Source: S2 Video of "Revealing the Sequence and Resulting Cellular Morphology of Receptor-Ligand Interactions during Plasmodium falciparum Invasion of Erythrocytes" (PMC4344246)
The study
The authors film living Plasmodium falciparum merozoites (the blood-stage form that is released when a schizont ruptures) meeting human erythrocytes in culture. They block chosen parasite-host interactions and compare how parasites and erythrocytes behave.

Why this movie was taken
It is one of the untreated baseline recordings, made for each parasite strain before any blocking experiment. The strain is D10 (line D10 PfM3'), with no inhibitor. A late schizont in a settled layer of erythrocytes was watched at 37 °C and recorded around the time of rupture. It is a single brightfield (grey) view with no fluorescent marker. The caption gives 4 frames per second; the printed clock, partly cut off, appears to run from about 10 s to 3 min 0 s. No scale is given. The companion S1 Video uses coloured arrows and short text labels; whether this one does is unsure.

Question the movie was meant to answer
Under normal conditions, what do D10 merozoites do when they meet erythrocytes, how do the erythrocytes respond, and with what timing?

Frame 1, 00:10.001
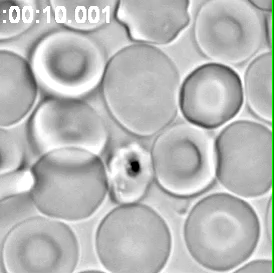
A late *Plasmodium falciparum* schizont sits among human erythrocytes and still holds its brood. It is the compact, lumpy cell near the middle, and its dark core is haemozoin, the crystalline waste of digested haemoglobin. The knobbly contents around the pigment are probably packed merozoites, though individual ones cannot be resolved here.

From other work, egress begins when parasite proteases help break down the vacuole membrane and then the host cell membrane. The freed merozoites must find a new cell quickly. They attach and often deform the erythrocyte strongly while bringing their apical end to its surface. Rh5 then engages basigin, the AMA1-RON2 junction forms, and an actomyosin motor drives entry, typically within tens of seconds. The erythrocyte often becomes spiky (echinocytosis) afterwards and later recovers. This uninhibited D10 recording sets the normal sequence and timing against which blocked interactions can be judged.

For now the system is poised before rupture. Several erythrocytes touch or lie close to the schizont, so released merozoites would have targets within a short reach. These neighbours have smooth outlines, with no merozoite clearly attached. One more distant erythrocyte already has a jagged edge, so its shape cannot be credited to this release.

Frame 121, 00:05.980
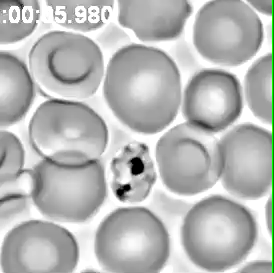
The schizont is still intact and holding its brood about 4 s later. The clock is counting down, so zero probably marks rupture, which would be roughly 6 s away.

Its contents now look lumpier, with rounded bumps along the edge around the compact haemozoin, which fits merozoites packed against the surrounding membranes. A second dark patch has sharpened at the far end of the cell, but the erythrocytes change contrast over the same seconds, so a focus shift explains most of this, and the patch need not be new pigment or a moving parasite.

From other work, the vacuole membrane can break down before the host membrane, and schizonts often swell or round up just before egress. Here the schizont stays oval without clear swelling, so neither step can be confirmed. No merozoite has escaped, and the neighbouring erythrocytes show no local indentation or spikes, so they give a pre-contact baseline for the release.

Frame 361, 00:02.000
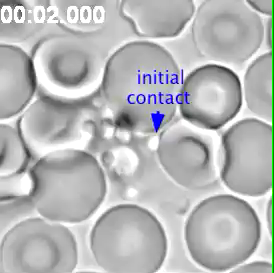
The schizont has ruptured, and its merozoites are meeting new host cells within about 2 s. The clock has passed zero and now counts up, confirming that zero marks egress. Around 0.7 s before it, rounded merozoites became distinct around the haemozoin as the schizont's outline faded, though focus also changed. By 0.5 s after, several lay beyond the schizont, mostly toward the upper-left erythrocytes; by 2 s most were bunched between those cells, with a few scattered elsewhere.

That one-sided burst is probably mainly passive: in other work, stored pressure and the curling host membrane fling merozoites outward. The haemozoin was carried along with it and now lies as a blurred dark clump among the merozoites. A bright round body stays behind; it may be leftover cytoplasm or membrane, and its identity is uncertain.

The label, present from 1.5 s, marks initial contact between one merozoite and the erythrocyte to the schizont's right, whose edge is not clearly indented. The upper-left erythrocyte, rounded at rupture, has its near end drawn out to a hooked point against the crowding merozoites. That is probably early deformation, though overlapping parasites contribute. No entry or echinocytosis is visible.

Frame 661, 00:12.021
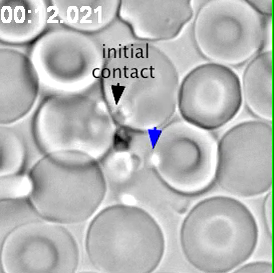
Ten seconds after the first labelled contact, merozoites are still finding host cells, and adhesion has not yet led to visible entry. The merozoite on the right-hand erythrocyte has stayed at its edge throughout. That persistence suggests attachment rather than collision, yet the host shows no clear indentation.

A second contact, labelled from 11.5 s, now involves the large upper erythrocyte. Bright bodies lie just inside its lower-left outline, and a faint curved crease is starting to spread from them across its face, which was featureless 2 s earlier. This host is therefore probably beginning to deform within about a second of contact. Another one or two merozoites have reached the lower erythrocyte's margin.

The erythrocyte to the left, drawn out at 2 s, became rounder between about 7 and 10 s and shifted toward the egress site. Relaxing deformation or simple settling would both fit; mottling may be merozoites on its surface.

The haemozoin has resolved into a compact dark clump beside the bright round body.

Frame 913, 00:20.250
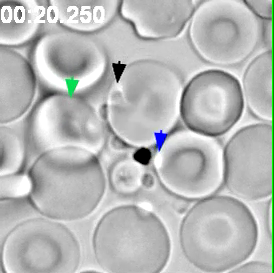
The upper erythrocyte has deformed in two waves since its labelled contact at 11.5 s. In the first, a looped crease spreads from the merozoite toward the middle of the cell by about 12.5 s, persists to about 16.5 s and fades by 18 s. In the second, the cell shifts abruptly toward the egress site between about 19 and 20 s, and the host membrane folds into a notch around the parasite, which now sits higher on the cell's left flank. In other work, such transient folds and ridges come before internalisation (PMC8206130), and strong deformation depends on EBA and Rh ligands and the parasite's actomyosin motor. Such pulling probably acts here, and may help bring the apical end to the membrane. This looks like wrapping, not entry.

The left erythrocyte is labelled as contacted at 16.3 s. Merozoites have crowded it since rupture, so the label picks out one parasite rather than the first touch. Bright bodies overlie it and a crease-like contrast appears by 17.5 s, but focus changes make deformation uncertain. The right-hand merozoite has held on for almost 19 s without clearly indenting its host, so response timing varies within one release. The lower erythrocyte may be dented slightly beneath its merozoite.

The haemozoin has drifted off the bright round body, so the two are separable remnants.

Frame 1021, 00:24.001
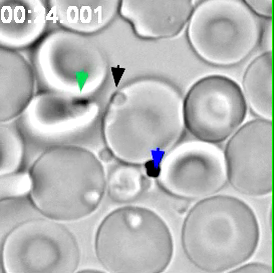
The upper erythrocyte has finished its strong deformation, while the left one is just beginning to wrap. By about 22 s, roughly 10 s after labelled contact and where the movie marks the end of deformation, the upper cell's notch has relaxed into a smooth contour. The merozoite stays just inside that margin, so the host has let go of its shape change but not of the parasite. In other work, a short pause like this precedes entry, probably as Rh5-basigin binding and the AMA1-RON2 junction take over; a body inside the outline does not yet prove entry.

The left erythrocyte draws off its lower neighbour between 21.5 and 22.3 s, then folds into a cup by 24 s, probably around its merozoite. This clear wrapping settles the earlier doubt.

On the lower erythrocyte, a merozoite shifts inward from the rim, and another appears on the lower-left cell; surface gliding or rolling fits as well as entry. The right-hand host, nearly round until about 20.5 s, then flattens and thickens along one side, losing about a tenth of its outline area by 22.5 s. Weak deformation by its merozoite, tilting or crowding could each explain this; the parasite itself is obscured as haemozoin drifts beside it.

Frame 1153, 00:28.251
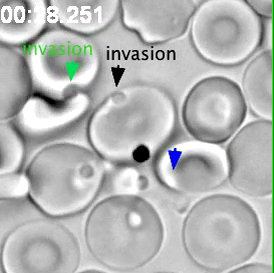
Two merozoites have moved from deforming their hosts to entering them. On the upper erythrocyte the movie marks invasion by 25.3 s, about 3 s after deformation ended and 13 s after contact. The parasite makes a shallow notch in the rim, then lies just within the outline by 28 s. Beneath this, the AMA1-RON2 junction is probably drawn over the merozoite by its actomyosin motor while a vacuole forms around it. The host becomes more oval as it pulls away from its right neighbour, so entry does not leave it mechanically quiet.

The left erythrocyte is labelled end of deformation at 26.3 s and invasion by 28.3 s, yet it stays cupped around a merozoite at its lip. Entry can evidently begin before the host recovers its shape, though tilting may exaggerate the cup.

A merozoite wedged beside the lower-left erythrocyte seems to transfer onto it, denting its edge around 25-26 s before moving inward by 27 s. The right-hand merozoite's marker shifts onto its host's face as haemozoin drifts clear; entry there remains unproven.

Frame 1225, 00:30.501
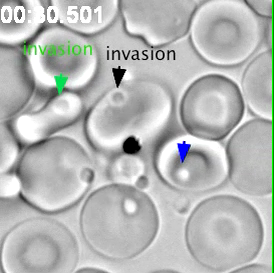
The two invading merozoites are now further inside their hosts, while other contacts still look confined to the surface. The left erythrocyte opens from its cup between about 28.5 and 29.5 s into a dumbbell, probably a biconcave disc seen edge-on, with the merozoite as a round body within one thick end. Membrane elasticity probably restores the shape as wrapping forces fade and the parasite passes through its junction. The upper host's rim has smoothed over its merozoite, now ringed just inside, which fits a forming vacuole. That cell keeps elongating and bending, though neither host has become spiky.

The lower-left erythrocyte's merozoite slides back to the rim by 29.3 s and stays there, so its earlier inward shift was probably surface movement, not entry. The right-hand merozoite reappears as a bright spot and shifts from the rim onto its host's dimple by 30 s. Gliding, rolling or host tilting could explain this; after some 28 s of contact, it shows no clear entry.

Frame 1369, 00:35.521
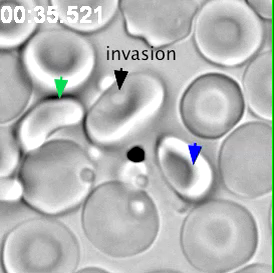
The right-hand erythrocyte now deforms strongly, about 29 s after its merozoite's first contact. Its dimple deepens by 31.5 s, one corner pinches by 32.3 s, and by 33.3 s the cell has folded into a narrow, tilted cup and drawn away from its right neighbours. The merozoite's bright spot fades from the dimple as this happens, so the parasite is probably tucked in the fold; tilting could hide it equally well, and entry is not shown. By 35.5 s the contour is smoother but still cupped. Its long surface movement may have ended in a better grip, through stronger EBA/Rh ligand binding or apical contact.

The left host bends from a dumbbell into a bean, and its parasite is no longer distinct. Its invasion label has gone by 35.5 s, perhaps marking completed entry. The upper host, still labelled, keeps its parasite inside while it narrows and its rim thickens, while another bright body, probably a second merozoite, lies outside the same flank. Neither host is spiky yet. The lower-left merozoite stays at the rim.

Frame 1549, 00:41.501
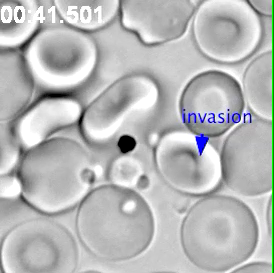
The third invasion begins as the right-hand host relaxes, its merozoite having needed far longer than the others to reach this step. The narrow cup opens progressively from about 36.5 s into a broad oval disc, and the movie marks invasion by 40.5 s, some 38 s after contact but only about 9 s after strong folding began. The delay therefore lay mainly in surface attachment, probably because productive apical contact came late. A curved crease remains at the dimple, but no parasite is distinct inside, so entry here rests on the movie's label.

The upper host's invasion label goes by 36.5 s, about 11 s after it appeared, probably marking completed entry. Its parasite fades as the cell narrows and bends into a bean, while the left host stays bean-shaped. Membrane tension, tilting or early dehydration could explain this; neither is spiky.

The extra body leaves the upper host's flank by 37.5 s without visibly entering, probably a failed contact. The lower and lower-left merozoites still show no clear entry.

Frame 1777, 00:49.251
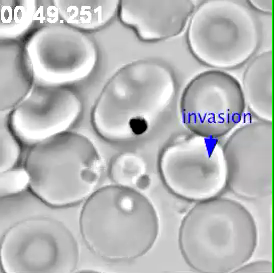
The upper and left hosts are reopening after their parasites' apparent entry, so their bean shapes were temporary. The upper cell broadens into an oval by 45 s, while the left opens from about 46 s into a bowl with a fresh hollow on its far side. Elastic recovery and tilting could both contribute; lasting shrinkage now looks less likely.

In the upper host, one bright spot appears by 48 s and a second by 49 s. They may be the internalised parasite coming into focus plus another merozoite, or the first surface bumps of echinocytosis seen face-on. Its outline is still smooth, so crenation is not established.

The right-hand host's crease softens into a shallow dimple with a dark spot near the marker, possibly its parasite. The label persists after about 9 s, so completion is not marked. A bright body, perhaps another merozoite, reaches this host's rim as its contour becomes uneven.

Another bright body wanders beside the lower-left cell's rim, where its attached merozoite still shows no clear entry.

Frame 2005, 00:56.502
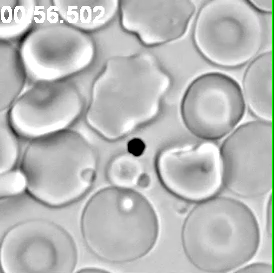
The first invaded erythrocyte is now undergoing echinocytosis. The movie marks its start at 51.3 s, about 26 s after invasion began in the upper host and 15 s after entry apparently ended. A bright spot on its face reaches the rim at the marker, so that spot was probably the first surface bump. The contour turns angular by 53 s, then scalloped all round by 56.5 s, so the response involves the whole membrane, not just the entry site. In other work, crenation probably comes from rhoptry contents adding or rearranging lipid in the host membrane; the older idea of calcium-driven potassium and water loss is weakened because blocking the Gardos channel did not prevent it (PMC8206130). The other spot may be a bump or a surface merozoite.

The right-hand host's invasion label disappears by 53 s, roughly 13 s after appearing, probably marking completed entry. Its dark spot persists while its upper rim puckers; early crenation or the nearby body could explain that. The left host remains a smooth bowl despite similarly early entry.

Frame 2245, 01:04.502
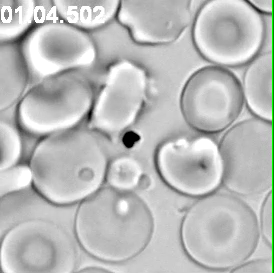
Echinocytosis in the upper host advances from a scalloped disc to a compact, spiky cell within about 13 s of its marked onset. Its bumps sharpen into points by 58-60 s, then its broad face draws in to a narrow, thick block by 62 s and largely holds that shape. Thin projections along its right flank are probably spicules, although surface merozoites could contribute. Continuing membrane bending from altered lipids would fit. Tilting may exaggerate the narrowing, so volume loss is not shown.

The left and lower-left erythrocytes shift toward the space this host vacates, probably released or pulled by the contact. The lower-left cell's merozoite appears inside the outline by 59 s, but it stays nearly in place while the cell moves across it, so overlap is likelier than entry.

The right-hand host's upper-rim notch deepens slightly without spreading into spikes. The left host stays smooth despite its similarly early invasion, so the two early-invaded cells have clearly diverged in timing.

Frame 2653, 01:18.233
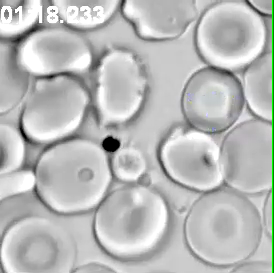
Echinocytosis has now begun in the other two invaded hosts, marked at 1:10.5 in the left and 1:17.0 in the right. The delay from labelled invasion is about 42 s in the left and 37 s in the right, compared with about 26 s in the upper host. The left host's smooth upper margin becomes uneven and angular by 1:14, and small bumps stand out by 1:18, while the opposite edge stays smooth. Similar entry times can thus lead to quite different delays, perhaps reflecting how much rhoptry material each host receives or its membrane properties. In the right host, the upper rim changes from a notch to an irregular projection and its margin beside the right neighbour becomes uneven near the dark spot, although spikes are not yet widespread.

The upper host reopens from a block into an oval but remains crenated. Its spicules become finer and more evenly spread, so tilting probably exaggerated the earlier narrowing.

The lower erythrocyte changes abruptly from a flat disc into a thick-rimmed bowl around 1:14, with its merozoite near the upper rim; late deformation or tilting could explain this. The lower-left cell again moves across its stationary body, strengthening the case for overlap over entry.

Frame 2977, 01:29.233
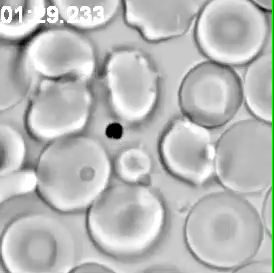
Echinocytosis is spreading over the left host and becoming plain in the right one. In the left host, two blunt bumps stand off as the upper margin flattens by 1:22. The cell then broadens again, and by 1:29 bumps mark its face and right shoulder while its lower rim stays smooth. Rocking of the cell could explain the brief flattening, but the added bumps fit membrane bending that spreads from one side.

The right host holds its upper projection, then draws out a lower point between about 1:25 and 1:27. By 1:29, about 12 s after its marked onset, it is smaller in outline and angular, with peaks around much of its rim. A single nearby merozoite cannot explain this, so the label's onset is borne out by change over the whole cell.

The upper host remains an oval echinocyte, without recovery. The lower and lower-left erythrocytes remain smooth, so crenation still tracks apparent invasion rather than mere contact.

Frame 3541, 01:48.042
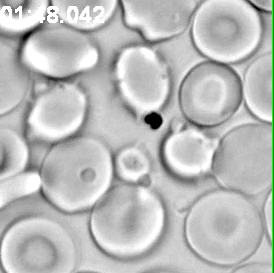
Echinocytosis is now well developed in the right host and has advanced in the left, so all three apparently invaded erythrocytes are crenated. The right host draws back its lower point by about 1:38 and becomes compact and rounded, its outline shrinking to about half its area before invasion, while fine projections and a bleb-like knob appear along its upper and right rim by 1:48. The left host passes through an angular, many-cornered shape, then rounds up with thin points on its upper and left margins. In both, blunt corners give way to a thicker body with small spicules, as the upper host showed earlier. Continuing outer-leaflet expansion would fit; a smaller outline alone cannot prove volume loss, because the cell also thickens.

The upper host stays crenated almost 57 s after marked onset, without clear recovery. The drifting haemozoin reaches its lower tip by about 1:41, then moves with it as the cell tilts, suggesting that the remnant has stuck to a projection there. The lower and lower-left erythrocytes remain smooth despite contact, so touch alone does not trigger crenation. In other work, merozoites blocked from entering by cytochalasin D still crenate their hosts (PMC8206130), so crenation reports commitment of the parasite rather than completed entry.

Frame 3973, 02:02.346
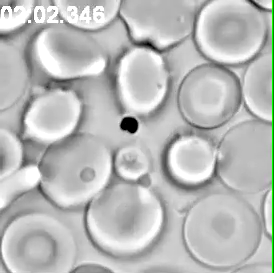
The three invaded erythrocytes are settling into a late, compact stage of echinocytosis, with no return to the disc shape. The right host changes most. It keeps its knob and side projections until about 1:57, then by 2:02 shows a nearly circular, thick body with only faint bumps on its upper rim. A bright spot stays at its contact with the right neighbour, perhaps a projection caught there. Its outline has held near 45% of its area before invasion for about 9 s, so this is more than a passing tilt and fits a move toward a sphero-echinocyte, though rotation could still hide spicules.

The upper host shows a fringe of fine projections at 1:55, then a smoother oval by 2:00. Without regaining a dimple, about 71 s after onset, that is more likely tilt or focus than recovery. The haemozoin tumbles around its lower tip and has a slight gap from it by 2:02, so any attachment is loose or breaking. The left host keeps its upper spicules and lower-left point, while the contacted lower and lower-left erythrocytes remain uncrenated.

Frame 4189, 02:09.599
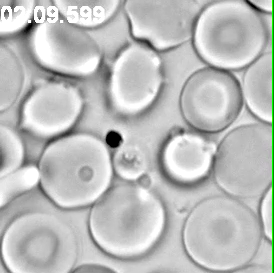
All three invaded erythrocytes remain echinocytes, with no disc recovery 78 s after marked onset in the upper host. The right host stays compact and nearly circular, with an outline still under half its area before invasion. Its knob returns to its upper rim by 2:08, and small bumps mark its face by 2:09 as a projection stands out beside its right neighbour. Rotation or focus therefore probably hid its spicules at 2:02, but the rounded, thickened body is real, so this cell is a spicule-bearing sphere rather than a relaxing disc. Likewise, a bright point on the upper host's right shoulder shows that its smooth phase was not recovery.

The haemozoin touches the upper host's lower tip again at 2:03-2:06, then separates by 2:07 and drifts to rest between the residual bright body and the lower-left erythrocyte, so any attachment was weak. The left host keeps its upper spicules and lower-left point. The contacted lower and lower-left erythrocytes still lack crenation; the round body stays put within the lower-left cell's outline, but the cell barely moves, so this interval does not test overlap against entry.

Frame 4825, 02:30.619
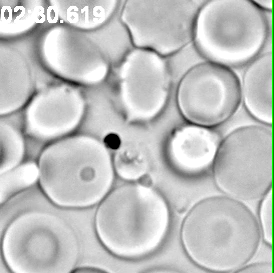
All three invaded erythrocytes remain echinocytes, now about 99 s after marked onset in the upper host and 80 s in the left one. None regains a dimple. The left host's upper spicules are largely lost from view at 2:13-2:20, then reappear by 2:23 in much the same place. So quick a return suggests rocking or focus change rather than membrane recovery and renewed crenation. The upper host narrows slightly as bumps become clearer along both flanks, and the right host stays round and thick at a steady size, with dark spots on its face by 2:30 that are probably spicules turned toward us. The response has therefore reached a plateau, as if the membrane change were complete and not yet being reversed.

The lower erythrocyte's shallow hollow sharpens into a straight crease, but its rim stays smooth. The small body beyond its upper edge keeps its place against the bright residual body, so it is probably held by that remnant rather than attached to this host; the cell's own merozoite shows only as a bright patch just inside the rim. The lower-left cell is also uncrenated; its round body barely moves relative to it, leaving overlap versus entry unresolved.

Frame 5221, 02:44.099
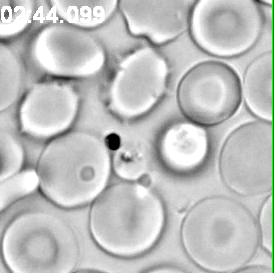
All three invaded erythrocytes stay crenated, about 113 s after marked onset in the upper host and 93 s in the left, so the membrane change outlasts entry by minutes. The upper host keeps spicules along both flanks as it abruptly tilts toward its right neighbour after 2:41, and the left keeps its scalloped upper rim and lower-left point. The right host shows a spiky fringe at 2:39-2:41, then looks smoother by 2:44 as it separates from its right neighbour. Because the marks on its face shift too, while its compact size does not change, rolling or refocusing explains this better than recovery.

The uninvaded lower erythrocyte drifts gradually left while the small body beyond its upper edge stays beside the bright residual body, as expected if the remnant holds it. The lower-left cell's slight shift past its round body mildly favours overlap; both cells remain uncrenated.

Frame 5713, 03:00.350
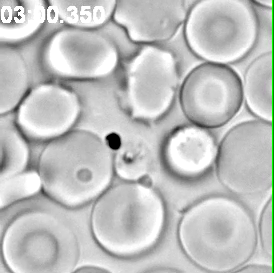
All three invaded erythrocytes are still echinocytes at 3:00, about 129 s after marked onset in the upper host, 110 s in the left and 103 s in the right, so the membrane change persists while the cells themselves move. The upper host turns more upright and drifts toward its right neighbour, carrying its flank and tip spicules with it. The right host's fringe comes and goes, then dark points cover its face by 3:00, probably spicules seen end-on as it rolls. The left host shows upper bumps at 2:57 and a smoother rim at 3:00; that quick change fits rocking or focus better than recovery.

In other work, echinocytosis lasts a few minutes before the host returns close to its original shape (PMC8206130), so recovery probably lies beyond this recording. Cells contacted without shown entry remain uncrenated, and the lower-left cell's round body is still unresolved. Labelled contact-to-invasion times varied from about 12-14 s to 38 s, mainly through the slow start of strong deformation in the right host.

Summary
A *P. falciparum* schizont holds merozoites around haemozoin until rupture at clock zero. Freed merozoites must grip an erythrocyte, bring the apical end to its membrane, form a junction and push inside. Three erythrocytes follow this course, with entry partly dependent on the movie's labels.

- Upper host: contact at 11.5 s, a first wave of creasing at 12-16.5 s, wrapping at 19-20 s, relaxation by 22 s, invasion at 25.0 s and echinocytosis at 51.3 s.
- Left host: labelled contact at 16.3 s (merozoites crowd it from about 0.5 s), a cup by 24 s, invasion at 28.0 s and echinocytosis at 1:10.5.
- Right host: contact at 1.5 s, slow flattening from about 21 s, strong folding only at about 31.5-33.3 s, invasion at 40.0 s and echinocytosis marked at 1:17.0.

Invasion labels last about 7-13 s. In other work, EBA and Rh ligands support deformation, Rh5-basigin binding precedes the AMA1-RON2 junction, and actomyosin drives entry; none is visible here. All three hosts shed their early wrapping, then stay crenated to 3:00 without visible recovery. The right host ends as a compact, spicule-bearing sphere with about 45% of its outline area before invasion.

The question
D10 merozoites attach, trigger strong host deformation, enter as deformation relaxes, and leave the host to crenate later. Labelled contact to invasion takes about 12-14 s twice and 38 s once; labelled invasion to crenation takes about 26, 42 and 37 s (upper, left, right). The movie answers partly. Frames at 12-24 s show deformation, 25-30 s the clearest entry, 31-41 s the delayed invasion, and 0:51-1:48 echinocytosis. Right-host entry rests mainly on its label, two contacted cells have unresolved outcomes, and recovery is not reached. In other work, hosts crenate even when cytochalasin D stops the merozoite from entering (PMC8206130), so crenation alone does not prove entry. Three events from one release cannot define normal timing for D10.

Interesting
1. The upper host creases within about a second of contact, while the right host carries its merozoite for about 20 s before any clear change and 30 s before folding. Once folding starts, it is invaded within about 9 s. Strong deformation may mark commitment, perhaps when the apex engages. Moderately sure, since the slow flattening could be weak deformation or tilt. Test with merozoite calcium reporters, an apical marker and Rh/EBA blockade.

2. The upper and left hosts are invaded 3 s apart but crenate 19 s apart; the right host, invaded last, crenates after an intermediate delay. The size of the rhoptry discharge or the host membrane's lipid state could set the delay. Water loss through the Gardos channel is less likely, because blocking it did not stop crenation in other work (PMC8206130). The difference is clear; its cause is a guess. Test with a tagged rhoptry-bulb protein, erythrocyte calcium dye and altered membrane cholesterol.

3. The lower-left cell carries a ringed round body without crenating. The body stays within about 5% of a cell diameter of one place from about 1:03 to 3:00, and the cell slides across it by about a fifth of its diameter around one minute, so overlap is likelier than silent entry, with moderate confidence. The lower cell is also open: its own bright merozoite is separate from the small body beside the remnant, so that small body should not be read as its failed invader. Test with membrane dye, z-stacks and follow-up to ring stage.

